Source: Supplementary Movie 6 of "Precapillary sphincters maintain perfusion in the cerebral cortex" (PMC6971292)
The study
The authors use two-photon microscopy in living mice to examine where first order capillaries branch from penetrating arterioles in the cortex. They study the precapillary sphincter, a mural cell encircling a narrowing of the lumen at the branch point, often followed by a wider part, the bulb.

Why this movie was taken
It is part of the work on cortical spreading depolarization (CSD), a slow depolarizing wave. CSD was triggered by injecting 0.5 M potassium acetate into the cortex about 2 mm from the imaged site, in an anaesthetised NG2-dsRed mouse with a craniotomy over the somatosensory barrel cortex. Red is dsRed under the NG2 promoter, marking mural cells; green is FITC-dextran in the vessel lumen. One panel; the methods describe a single plane through one branch from arteriole to first order capillary, including sphincter and bulb. Printed phase labels mark stages defined by the authors. Methods give 0.81 frames per second and 0.255 µm per pixel, but the movie's playback rate and scaling are not stated; there is no clock or scale bar.

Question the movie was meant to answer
Do vessel width and flow at this branch point change during CSD, and if so how, when and in which segments?

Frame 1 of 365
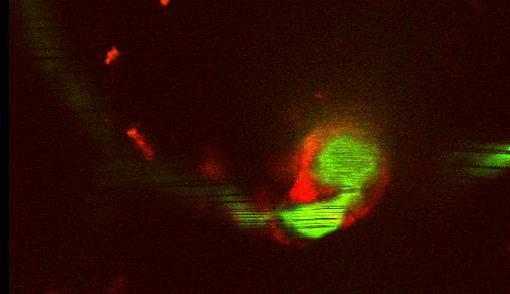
A penetrating arteriole dives through the cortex here and feeds a first order capillary through a guarded branch point. The arteriole is cut across, so its FITC-dextran-filled lumen appears round, partly wrapped by NG2-dsRed mural cells. At its edge the lumen pinches to a short neck, the presumed precapillary sphincter, then widens into the bulb before continuing as a thinner capillary that fades as it leaves the focal plane. A bright dsRed cell body, probably the sphincter's mural cell, sits in the angle between arteriole and bulb, with labelled processes flanking the neck and bulb.

Mural cells contract when their cytosolic calcium rises and relax when it falls. Because resistance rises steeply as a lumen narrows, small changes in tone at this neck could strongly alter capillary supply. CSD will challenge that control: in mouse cortex, the depolarizing wave releases potassium and other vasoactive signals that can constrict vessels, dilate them, or do both in sequence.

No phase label is shown, and the branch looks like a resting one: the neck is narrow but open, and bulb and capillary are filled. Dark streaks across them are dextran-excluding red cells passing during the line scan, so blood is flowing, though streaks alone give no speed.

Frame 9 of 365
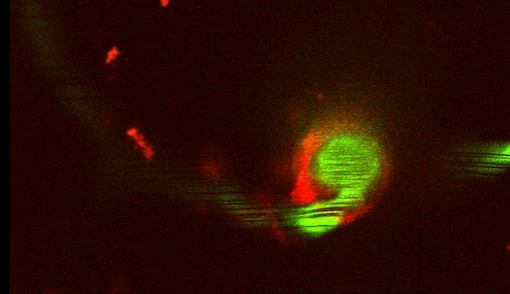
The branch point appears to open slightly at its inlet, but it does so in a single step, which argues against relaxing mural cells. Between one frame and the next, about halfway through the interval, the arteriole lumen becomes about a tenth wider and the neck about a fifth wider; after that the arteriole stays level while the neck is already easing back from its widest. Smooth muscle and pericytes losing tone as their calcium falls would be expected to widen a lumen gradually over several frames, whether through vasomotion or an early response to the approaching CSD.

A sudden tissue movement explains the step better. Over the same frames the bulb's outline becomes about a tenth smaller, and the capillary and the dsRed process beneath the bulb fade, as they would if the plane had shifted through the branch and cut the neck closer to its full width. The bulb's apparent shrinkage is therefore not good evidence of constriction, and the opening of the neck is not good evidence of dilation.

Red cells still streak through the neck, bulb and capillary, so the branch remains perfused. Whether flow has risen cannot be judged from these streaks.

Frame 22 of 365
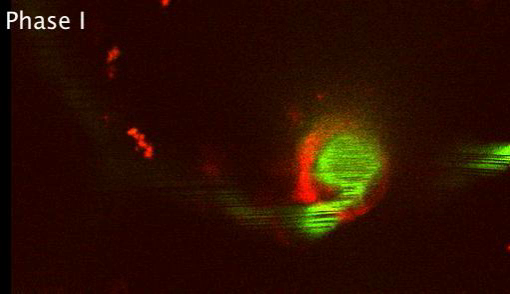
The branch has entered the authors' Phase I, and its inlet has lost the extra width it showed a moment ago: the neck settles back by about a tenth, close to its first width. The arteriole lumen changes by only a few per cent. If the mural cells are starting to gain tone, as the early constriction of CSD would predict, the effect is still too small to separate from movement. The label places the branch in the CSD response, yet it does not show when the depolarizing wave reaches these cells.

The bulb becomes narrower and shorter and the capillary beyond it dims, while other dsRed-labelled structures nearby come into view. A gradual change of plane, probably from tissue movement, explains this at least as well as bulb contraction.

Red cells still leave dark streaks through neck and bulb, so the branch remains perfused and the sphincter is open.

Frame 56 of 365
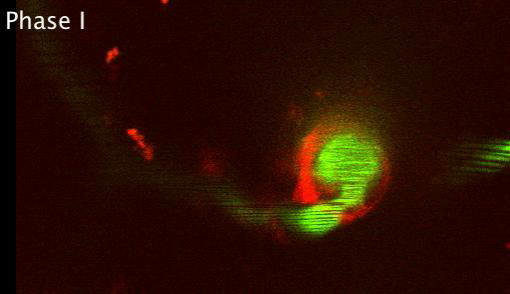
The branch point narrows slightly and then begins to recover during this stretch of Phase I, so its mural cells may pass through a weak, transient contraction. The arteriole lumen shrinks by about 6% over some twenty frames, the neck narrows by about 8% and the bulb slims with them; all three then start to widen again near the end. The dsRed-labelled wall beside the presumed sphincter cell edges inward with the lumen, which contracting mural cells would produce.

In other mouse work, penetrating arterioles constrict to about three quarters of baseline as the depolarization passes, before they dilate, and potassium released from astrocyte endfeet is one proposed trigger (PMC8037646). The timing here fits that first phase, but the change is far smaller. A slow drift of the plane could contribute, because labelled structures away from the branch shift a little and one slowly dims, although the capillary keeps its brightness. Mural calcium and the wave itself are not imaged.

Red cells keep streaking through neck, bulb and capillary. Their streaks stand out most strongly around the narrowest stage, which would be compatible with slower or more widely spaced cells but does not measure flow.

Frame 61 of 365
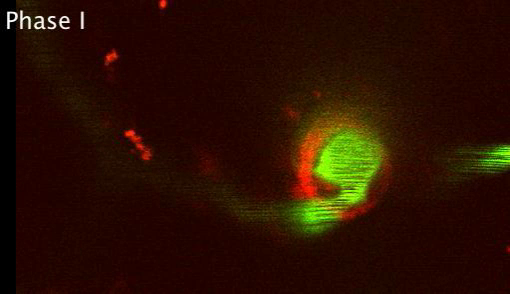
The branch point continues to recover its width, but an abrupt tissue movement makes the amount uncertain. The arteriole lumen widens by about 4% and the neck by about 9%, nearly all within two or three frames. At the same time the lumen's round outline becomes angular, with a corner pointing at the dsRed-labelled wall beside the presumed sphincter cell. Mural cells relaxing unevenly around the wall could produce both changes.

Tissue movement is the more likely cause of the new shape, because the bulb blurs, the capillary dims and the dsRed signal along the arteriole wall weakens over the same frames, while labelled structures away from the branch jump sideways together and one brightens. In other work, CSD makes cells swell as they take up ions and water, which could displace the vessel, but these frames cannot show that swelling or date the wave's arrival.

The neck remains a broad channel with red-cell streaks, so there is no sign that the sphincter is closing. The fading capillary is not evidence of reduced perfusion.

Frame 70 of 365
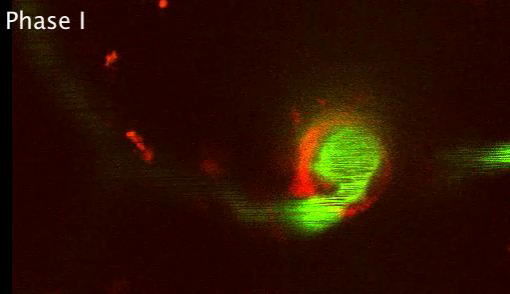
Dilation begins here, in the last frames labelled Phase I. The arteriole lumen widens by about 8% and the neck beside the presumed sphincter cell by about 10%, with nearly all of the gain in the final four or five frames, so their mural cells are probably starting to lose tone together. The early narrowing has been reversed, and the lumen is now wider than at any earlier time in the movie.

The lumen's corner persists through most of the interval, then softens at the end as the bulb brightens and the dsRed-labelled wall becomes clearer. Lumen and mural signals recovering together suggest that the branch has also moved partly back into the plane, which strengthens tissue movement as the explanation for the earlier angular outline. A return to the plane alone would not be expected to carry the arteriole beyond its first width, however, so some of the widening is probably real.

The bulb's outline is almost unchanged in size, so relaxation has not visibly reached it. Red-cell streaks cross neck, bulb and near capillary, showing continued perfusion.

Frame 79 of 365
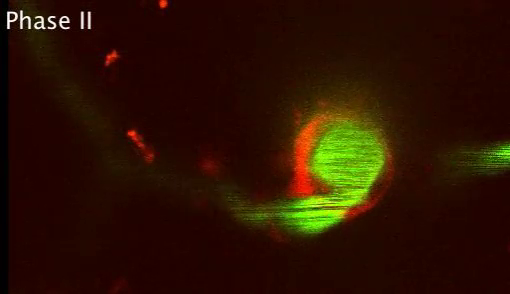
The whole branch point is now dilating quickly as the authors' Phase II begins. The arteriole lumen grows by about 11% and becomes rounder, losing its corner, while the neck widens by about a third and the wedge between arteriole and bulb, filled by the tip of the presumed sphincter cell, shrinks. The sphincter therefore opens proportionally more than the arteriole that feeds it, which should lower resistance at the inlet steeply. Mural cells in both segments are probably relaxing together as their calcium falls. Nitric oxide, prostanoids and moderate potassium have all been proposed as dilators after CSD; these frames cannot say which acts here.

The bulb enlarges too, by about a quarter in outline, and the capillary just beyond it becomes clearer. A small shift in plane may contribute to these downstream changes. Real dilation is convincing at the arteriole and neck, because the dsRed-labelled wall stays sharp and moves outward with the lumen while structures away from the branch hardly move.

Longer streaks cross the bulb and reach into the capillary, so red cells still pass; higher flow, though expected from a wider inlet, is not measured here.

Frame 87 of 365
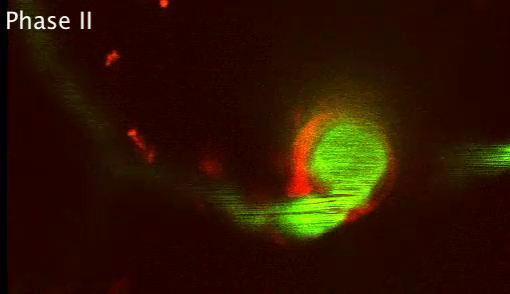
Arteriole, neck and bulb all keep dilating in Phase II, so their mural cells are still losing tone. The arteriole lumen widens by about 6% and the neck by about 13%, both faster early in the interval than late. The neck's edge flickers as the tip of the presumed sphincter cell shows more or less clearly between arteriole and bulb, but its widening is well beyond that variation, which makes sphincter relaxation secure.

The bulb's outline grows by about a quarter and the near capillary brightens with it, so relaxation is probably reaching the start of the capillary as well. The dsRed-labelled wall beside the presumed sphincter cell moves slightly outward with the lumen, which favours true widening. That cell's dsRed signal dims, however, so a small change of plane could add to the bulb's growth.

The red-cell streaks in the bulb are finer and fainter than in Phase I. Faster cells would be scanned by fewer lines and look like this, so the change is compatible with the higher flow a wider inlet should allow, but speed is not measured.

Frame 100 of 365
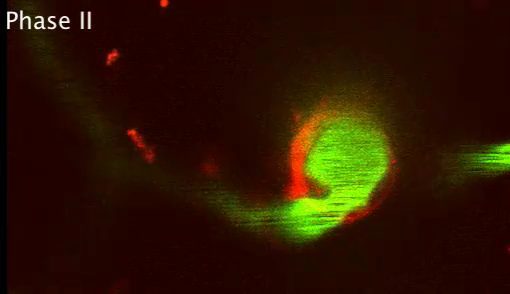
The arteriole keeps relaxing through this part of Phase II, while the sphincter and bulb approach their widest and level off. The arteriole lumen widens by a further 6%, and the dsRed-labelled wall next to the presumed sphincter cell shifts slightly outward with it. Lumen and wall moving apart together is what falling mural cell tone should produce, and it supports true dilation better than lumen growth alone.

The neck gains only about 5% and stops widening in the last frames, at nearly twice its early Phase I width. The tip of the presumed sphincter cell shows as a sharper notch between arteriole and bulb, but the channel past it does not narrow, so this is not evidence of renewed contraction. The sphincter seems to complete its relaxation slightly before the arteriole does.

The bulb fills to its largest outline about midway, then its capillary end dims and looks shorter in the last frames. So quick a change at one end is more likely a small shift in plane than constriction. Red-cell streaks still cross neck and bulb, so the wide inlet remains perfused, at an unmeasured rate.

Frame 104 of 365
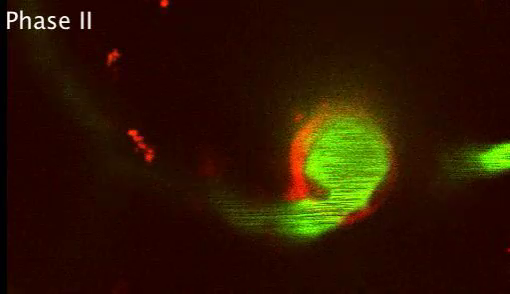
The branch point holds its dilated state over these few frames of Phase II. The arteriole lumen stays wide and nearly round, and the neck past the tip of the presumed sphincter cell remains equally broad. The dsRed-labelled wall also keeps its place, so the mural cells have probably settled at a low tone for now, although so short a stretch cannot show whether relaxation has ended.

What does change is how red cells pass. A smooth, dextran-bright patch in the bulb, on the side facing the presumed sphincter cell, gives way at once to dark streaks across the bulb's width. That patch was probably plasma with few red cells, soon replaced by cells entering through the neck. A similar streak-free patch appears at the end in the separate vessel beyond the arteriole, so such gaps are not special to the sphincter. They show uneven red-cell spacing in perfused vessels, not a change in calibre or a measured rise in flow.

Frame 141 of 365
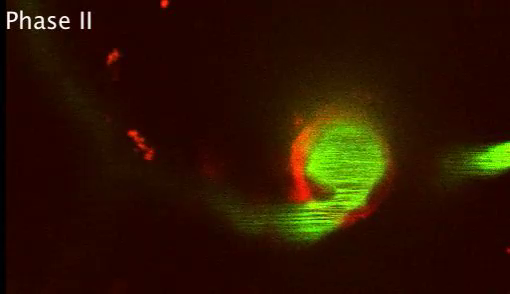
The dilation peaks and begins to reverse, and the sphincter regains tone before the arteriole does. The neck narrows from near the start of the interval and ends about 17% slimmer. Meanwhile the arteriole lumen first widens slightly, stays near its maximum for about twenty frames, and only then draws in, ending about 5% narrower. At the neck, the wedge holding the presumed sphincter cell's tip grows deeper and the dsRed band on the outer side becomes clearer. Renewed calcium entry, or fading dilator signals, could produce this contraction; a different mural cell type or a stronger local signal at the sphincter could explain its earlier start, but none of these is measured here.

The bulb's outline shrinks by about 15% with the neck, so the start of the branch as a whole contracts ahead of its parent vessel. Labelled structures elsewhere keep their places and brightness, which favours real narrowing, although the capillary beyond the bulb dims a little and a small drift in depth may contribute.

Red-cell streaks continue through neck and bulb, so the branch remains perfused and the sphincter is far from closed.

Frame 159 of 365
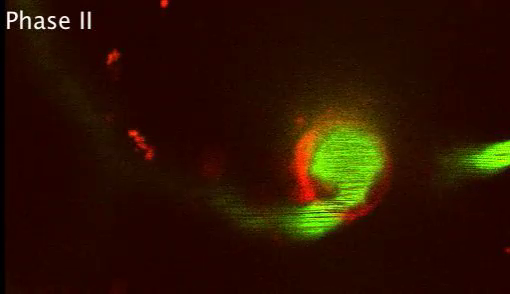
The branch point regains tone strongly in late Phase II, most of all at its inlet. The neck between the presumed sphincter cell's tip and the outer wall narrows by about a fifth, the bulb's outline shrinks by nearly as much, and the arteriole lumen narrows by about a tenth, faster toward the end. The sphincter therefore stays ahead of the arteriole in losing its dilation, which would raise inlet resistance before the arteriole itself has tightened much.

The dsRed-labelled wall beside the presumed sphincter cell moves inward with the arteriole lumen. Lumen and wall drawing in together is what contracting mural cells should produce, probably as their calcium rises again. The wedge holding the cell's tip deepens as the channel past it slims.

A change of plane explains little of this, because labelled structures away from the branch keep their places and brightness and the capillary hardly fades. Bulb contraction is therefore more credible here than when bulb and capillary dimmed together.

Red-cell streaks still cross neck and bulb: the inlet is tighter but open, and the branch remains perfused at an unmeasured rate.

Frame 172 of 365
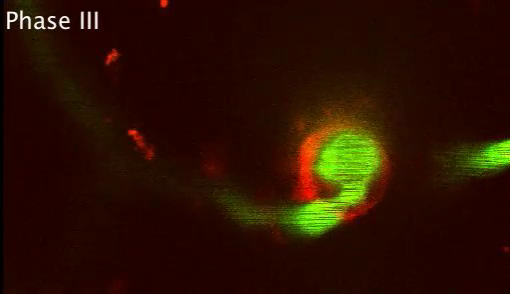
The arteriole now catches up with its sphincter: as the authors' Phase III begins, the arteriole lumen shrinks steadily by about 13%, while the neck narrows by less than a tenth. The inlet had already lost most of its dilation, so the mural cells contracting most in this interval are probably those around the arteriole. The dsRed-labelled wall next to the presumed sphincter cell follows the lumen inward and looks thicker, while lumen and neck pull back from the dsRed band on the outer side.

The capillary beyond the bulb stays visible, and dsRed structures elsewhere barely move, so a shift in depth explains little of this. The bulb slims only slightly.

In other work, a lasting reduction in blood flow follows CSD, and constrictor eicosanoids, including cyclooxygenase products in rats, are among the proposed causes (PMC11505892); none is measured here. Red-cell streaks still cross the neck, so the branch remains perfused, though resistance along the path into it has probably risen.

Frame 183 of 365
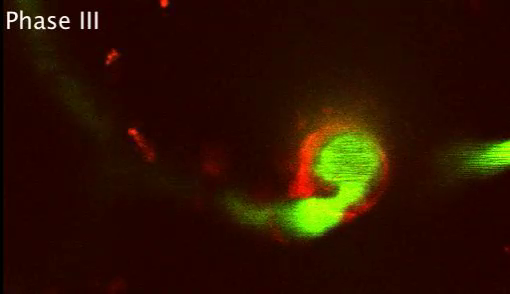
Red-cell delivery into the branch falters while the arteriole goes on constricting. The arteriole lumen narrows by a further 6% and the dsRed-labelled wall stays drawn in, so mural tone is still rising.

A few frames in, the neck abruptly falls to about half its brightness and loses its streaks, and it stays so for about seven frames, while the bulb downstream is crossed by fewer, thicker and steeper dark streaks. Steeper, thicker streaks mean that cells move more slowly across the scan. A dextran-excluding cell, or a crowd of red cells, held in the narrowed neck would explain both the dim, streak-free neck and the slow trickle beyond it. A focus shift is unlikely, because the change starts suddenly and spares the wedge and bulb beside it.

In the last frame the neck and bulb turn smooth and dextran-bright, while the arteriole keeps its fine streaks. Red cells have dropped out of the branch and plasma fills it. Another movie of this study, labelled by the authors as a red cell stuck at a sphincter, shows the same pattern of a smooth, bright bulb beside a streaked arteriole. No lodged cell is resolved here, so a blockage at the entrance is likely but not seen, and an open lumen no longer guarantees red-cell supply.

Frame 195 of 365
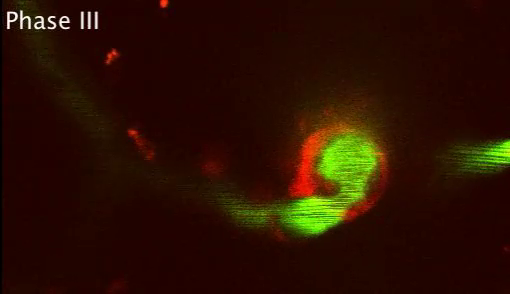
The branch carries plasma without visible red cells for about eight frames and then regains them, so this was a temporary interruption rather than a one-frame plasma gap. The bulb, neck and nearby capillary stay smooth and dextran-bright while the arteriole keeps its fine red-cell streaks, and the boundary between the two lies at the neck's mouth. Then one long, dark streak crosses the bulb, and many finer ones follow through neck, bulb and capillary by the end.

The neck does not widen before the cells return; it ends slightly slimmer, so relaxation of the sphincter probably did not release them. A cell lodged at the tight inlet and then pushed through or away would fit best, as in the sphincter stalls labelled by the authors in another movie, but it is not seen, and plasma may or may not have kept moving. The first returning streak is as steep as those just before the stoppage, which suggests that flow restarts slowly before the later, shallower streaks appear.

The mural cells are still contracting: the arteriole lumen ends about 5% smaller, with a clearer gap from the outer dsRed band. The bulb looks fuller here, partly because red cells are absent and plasma fills it brightly. Red-cell supply can therefore fail and recover at this branch without any fall in tone.

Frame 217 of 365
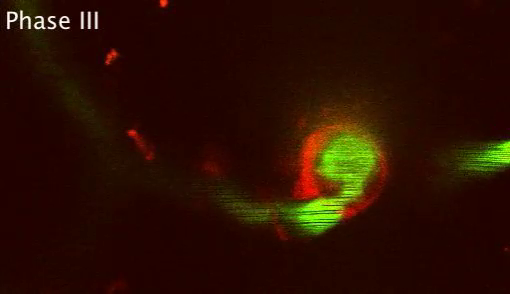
The arteriole holds its contracted state in Phase III, while the sphincter tightens further. The arteriole lumen keeps its reduced calibre, so its mural cells are probably maintaining tone. The neck narrows gradually by about a tenth and stands farther from the outer dsRed band, so the presumed sphincter cell is probably still adding tone after the arteriole has stopped.

The bulb changes more: its capillary end draws in and dims, while a dsRed-labelled process beside that end becomes easier to see. A mural cell contracting around the bulb could narrow it this way. Part of the change is only the return of red cells, which darken a bulb that plasma had filled brightly, and the process itself keeps about the same signal as the neighbouring lumen fades. Bulb constriction therefore remains tentative.

Red-cell streaks cross neck, bulb and near capillary, showing that the recovered supply is sustained although the inlet is now tighter than during the stoppage. The earlier loss of red cells therefore needs an added, temporary cause beyond this tone, most simply a cell caught at the entrance; a brief fall in driving pressure is less likely, because the arteriole kept its streaks.

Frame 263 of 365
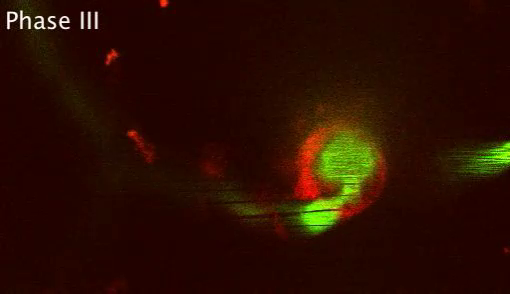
The branch point stays contracted through this stretch of Phase III, and its red-cell supply becomes irregular. The arteriole lumen varies by a few per cent without a trend, so its mural cells are probably holding their tone. The neck varies more and is slimmest near the end, about a tenth narrower than at the start. Further sphincter contraction is possible, but gaps between red cells make the neck's outline patchy.

In some of the later frames the fine streaks in bulb and near capillary give way to two or three dark ones, including a thick streak running from bulb into capillary, with smooth, dextran-bright plasma between; in others, close streaks return at once. Meanwhile the arteriole keeps its dense fine streaks. Cells are therefore entering this branch in uneven groups. Unlike the earlier interruption, red cells never disappear from the bulb, so this is a fluctuating supply rather than a second stoppage. An inlet near the limit for admitting red cells could cause it, as could chance spacing of cells in the arteriole.

The bulb also ends smaller and rounder, but its capillary end and the capillary fade together, so a depth shift still competes with constriction.

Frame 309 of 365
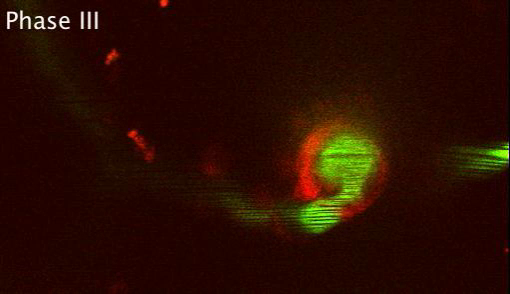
The branch point stays contracted in Phase III, and red cells keep entering it unevenly. Frames with several close streaks in neck, bulb and near capillary alternate with frames holding only two or three thicker ones, and by the end closely spaced streaks fill all three. Red cells never vanish from the bulb, so the inlet admits them irregularly while its mural cells hold tone.

The arteriole lumen and neck drift wider and narrower together several times without a lasting trend, by a few per cent in the arteriole and somewhat more in the neck. Each segment ends close to where it began, so changes in red-cell number cannot be credited to sustained sphincter relaxation. Small, coupled oscillations in mural tone are possible; the dsRed-labelled process beside the bulb does not vary in step with them, which weakens a depth shift as the cause without excluding it. The very slim neck noted last time now looks like part of this variation.

Isolated frames, including the last, show a distinct dark streak in the arteriole itself. Such single-frame events are probably small clusters of red cells upstream, and they suggest that part of the irregular supply arises outside the sphincter.

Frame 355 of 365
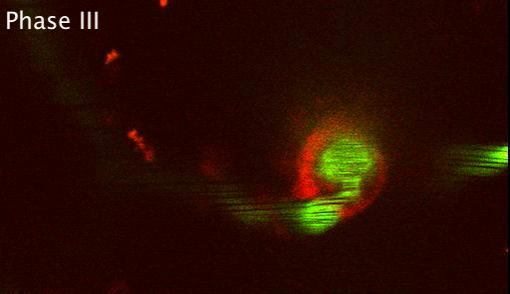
The branch point tightens a little further late in Phase III, with no sign that its mural cells are relaxing back toward the Phase II state. The arteriole lumen and neck widen together partway through, then draw in and stay in, ending about 7% narrower in both segments, at the smallest arteriole calibre so far and with a clear gap between neck and outer dsRed band. Because this last narrowing is held for more than ten frames, it is more than a brief swing of tone. Slow variation around a contracted level could still include it, and the bulb and dextran signal weaken over the same time, so a small depth shift may contribute.

Red-cell supply stays uneven but does not fail: a few thick streaks separated by bright plasma alternate in the bulb with finer, closer ones. The dark patches where neck meets bulb near the end are probably red cells crossing, not closure, since streaks fill the bulb beyond.

The distinct dark streak in the arteriole did not persist, and its streaks are mostly fine again, so there is no sign of a lasting upstream slowdown.

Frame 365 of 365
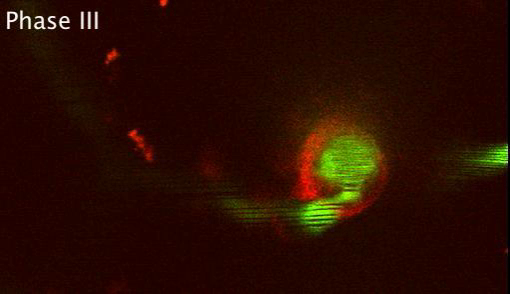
The branch point ends the movie contracted in Phase III, so its mural cells have not recovered their earlier low tone. The arteriole lumen fluctuates and ends a few per cent wider than at the start of this stretch, still near its narrowest, and the neck remains very slim beside the outer dsRed band. Its dark patch at the arteriole junction in the last frame is probably passing red cells, since streaks fill the bulb and near capillary beyond it.

Red-cell supply stays uneven: part of the bulb briefly turns smooth and plasma-bright, then dark streaks cross it again.

Overall, this movie shows a weak, transient narrowing in Phase I, then dilation of arteriole, neck and bulb that starts just before the Phase II label, with the neck opening most and regaining tone first. Lasting constriction follows in Phase III and leaves arteriole and neck roughly 10-20% narrower than early in Phase I. Mural calcium probably rose slightly, fell and then rose again, but it was not imaged. One red-cell stoppage soon after Phase III begins suggests that the tightened inlet can interrupt capillary supply, although flow is not measured.

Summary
The penetrating arteriole supplies the first order capillary through a neck guarded by NG2-dsRed mural cells. When these cells contract or relax, they change inlet resistance and thus probably red-cell supply. Times are frame numbers because real time is unknown. A one-frame step at frame 5 was probably tissue movement. In Phase I (label from frame 11), arteriole and neck narrowed by about 6-8% to around frames 35-50, then recovered. Dilation began around frames 67-70, just before the Phase II label (71). The neck nearly doubled, peaking near frame 97; the bulb peaked near 94 and the arteriole, about 40% wider, near 110. The neck then regained tone first: it had lost half its dilation by frame 149, the arteriole by 161, where Phase III is labelled. Lumen and dsRed wall moved outward and then inward together, which supports real relaxation followed by contraction. Red cells slowed at frames 176-182, vanished from the branch at 183-190, then returned. Both segments stayed narrow, tightening slightly after about frame 338. Mural calcium was not imaged.

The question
Largely answered for width at this one branch. There is a weak Phase I narrowing, which slow plane drift could partly mimic; dilation of arteriole, neck and bulb in Phase II, largest in proportion at the neck; and sustained constriction in Phase III. Compared with early Phase I (frames 11-22), arteriole and neck at the end (339-365) are about 13% and 18% narrower, so they have fallen below their starting width, although fading signal leaves some doubt about depth. The bulb ends smaller too, but its capillary end also fades, so its late constriction is uncertain, and capillary width cannot be judged. Flow is not measured. Finer, fainter streaks in Phase II fit faster flow, and one complete loss of red cells in Phase III shows a temporary failure of supply; later supply is only uneven.

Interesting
The neck leads the arteriole back to contraction by about a dozen frames. Sphincter pericytes may have a different calcium or receptor response from arteriolar smooth muscle. The lead is fairly secure; its cause is a guess. A mural calcium indicator imaged in both segments would test it.

Before red cells vanished, the neck stayed dim and streak-free for about seven frames while slow cells trickled past (176-182), then plasma filled the branch (183-190) as the arteriole kept its streaks. A cell caught in the tightened neck fits best, and looks like the stuck red cells labelled in another movie of the study, but no cell is resolved. Fast line scans with labelled red cells and leukocytes would show it.

A dark gap separates lumen from the outer dsRed band early in Phase I and again in Phase III, but closes in Phase II, when the lumen expands toward a band that moves less. Thickened endothelium or unlabelled mural cytoplasm could fill it. The gap is visible; its identity is a guess. An endothelial membrane label with depth stacks could identify it.

